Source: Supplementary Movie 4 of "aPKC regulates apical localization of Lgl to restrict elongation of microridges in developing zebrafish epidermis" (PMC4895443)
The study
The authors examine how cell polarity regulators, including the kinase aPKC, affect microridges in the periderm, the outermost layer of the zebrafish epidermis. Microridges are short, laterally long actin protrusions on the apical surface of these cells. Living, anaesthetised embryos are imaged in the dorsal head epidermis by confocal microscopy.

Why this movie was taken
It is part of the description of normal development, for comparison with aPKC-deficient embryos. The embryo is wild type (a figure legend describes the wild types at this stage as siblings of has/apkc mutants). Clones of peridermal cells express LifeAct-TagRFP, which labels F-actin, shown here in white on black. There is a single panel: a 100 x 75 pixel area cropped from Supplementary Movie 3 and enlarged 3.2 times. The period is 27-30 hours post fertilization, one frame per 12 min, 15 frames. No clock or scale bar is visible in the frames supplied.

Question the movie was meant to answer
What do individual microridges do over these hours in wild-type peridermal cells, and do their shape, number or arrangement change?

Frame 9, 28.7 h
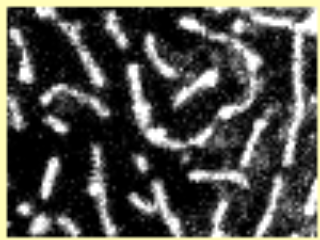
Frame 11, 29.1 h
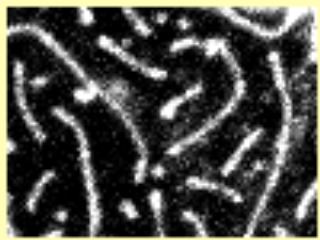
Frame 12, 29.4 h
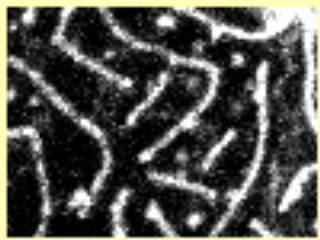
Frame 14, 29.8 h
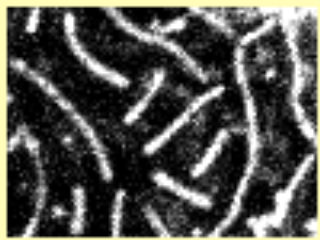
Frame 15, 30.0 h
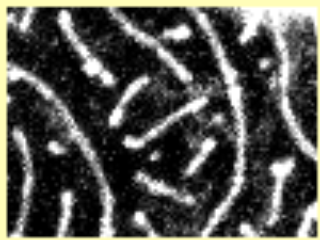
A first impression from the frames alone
A ridge end meets the side of another ridge, the second ridge is cut there, and the end pairs with first one arm and then the other. Frames: at 29.6 h the long ridge's free end lies close under an intact arc. At 29.8 h the arc is open there, and one arm is continuous with the long ridge through a tight bend. At 30.0 h that arm is a free stub and the long ridge is continuous with the other arm along a smooth line. Inference: this looks like reconnection. An end-to-side contact is resolved by cutting the target ridge, and the final pairing is the straighter one. Bending stiffness or cortical tension could select the partner. Ridge fusion and fission are known in general, but this ordered partner switch is more specific. It is one event with 12-minute gaps, close to the bright corner, so disassembly and regrowth could look the same.

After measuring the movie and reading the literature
Skin ridges swap partners where an end touches
In one wild-type fish skin cell, a ridge tip that came up to the side of another ridge was seen joined first to one half of it and 12 minutes later to the other half, with the first half left as a loose stub.

This is one event. No test of transfer against regrowth, of cause, or of a preference for the straighter partner could be made from these files, and the full switch was not found in any of the four independent movies opened.

Microridges are long, low actin folds on fish skin cells. The first reader saw a ridge end come up beneath an arc near a cell corner, the arc open, and the end pair with first one half and then the other.

The first and last states are clear. At 29.6 h the arc is unbroken and the tip lies apart from it across black background. At 30.0 h the tip is continuous with the left arm, and the right arm is a stub on the corner, again across background. The middle state is less clear. At 29.8 h the tip is continuous with the right arm, but the left arm fades beside the junction without a full gap, and similar dim values occur elsewhere across links that look joined. It may be a weak three-way junction. Drift, repeated frames and saturation do not explain the change.

With 12 minutes between frames, the order of contact and cut is not seen. The paper's faster film of an apkc morphant offers one related example at 30 seconds per frame. By eye, a tip meets the side of a ridge, a three-way junction lasts about ten minutes, and the corner-side arm then comes away before touching again. Measured link strengths agree only loosely: the tip link was rising before visible contact, the drop in the lost link coincides with general dimming, one link that should have been cut read high, and none reached background. The switch from one arm to the other is not seen there. This makes contact before separation plausible but does not show it in wild type.

The partner rule rests on one measured junction: 62 degrees dropped, 44 kept, with most straightening afterwards. The lost arm was also the one anchored to the corner in both events, so straightness, corner pull and chance remain open.

The source reports fusion as the cause of lengthening and marks the morphant contact as fusion. Figures 1 and 4 and the searched text do not show the accompanying cut; other figures and supplementary figure pages were not opened. Merging and breaking in living fish are already published, and myosin is credited with both in a later study I could not open. I judge this a small, real rearrangement of a known kind, whose only fresh element, an ordered partner switch, has been seen once.

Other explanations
1. Arc disassembly and regrowth, the new link growing into the gap: about 20%. For: 12 min is long and many ridges here change between frames. Against: both arms and the ridge stay recognisable in frames 13-15. Not excluded.
2. Corner movement or tension breaks the arc first, the tip then joins a freed end: about 12%. For: the arm is anchored to the corner and the field shifts about 11 px between frames 14 and 15. Against: by eye, contact comes first in Movie 11, another genotype.
3. Focus, projection or saturation artefact: about 3%. Against: the junction is away from the saturated corner and gaps reach background while neighbours stay bright.
Separate question, which arm is kept: straightness (44 against 62 deg), pull of the corner, or chance. By eye the lost arm is the corner-attached one in both events, so these are confounded. Cannot tell with 1 measured event.

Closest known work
Nearest opened: PMC4309568. Microridges in living zebrafish constantly bend, merge and break; its Fig. 2C legend marks bending, breaking and connecting in 2-min frames. Same: both component steps, same cell type. Differs: 2.5 dpf; no ordered switch of one end between two arms and no bend-angle rule in the passages read. What is left as new is only that ordered switch, seen once.
van Loon et al. 2021 MBoC (could not be opened; known from citation in PMC10238495): NMII minifilaments promote microridge fission and fusion. From memory, it reports minifilaments joining ends and severing ridges lying across them; it may contain this very sequence, which I could not check.
PMC10238495 (opened): merging and splitting involving several microridges; persistence length about 6.1 um; no selection rule in the passages read.
PMC7535935 (opened): keratins and plakins set ridge length; no fission or reconnection in the passages returned.
PMC6704121 (abstract only): microridge structure and Arp2/3.

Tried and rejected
Second candidate in main frames 9-11 (a U-shaped ridge, one arm later in line with an upper-left ridge; 85-92 deg rejected, 10 deg kept): dropped because the weakest-path test did not separate states (45, 60, 49 across links said to be connected, 43 across one said to be cut) and the field moved about 11 px. Movies 8, 9, 14: not scorable. In Movie 11, arrows were also seen at frames 20-24 and 72-76; I did not score these as partner exchanges. No systematic count of contacts was made, so no frequency or bias can be stated.

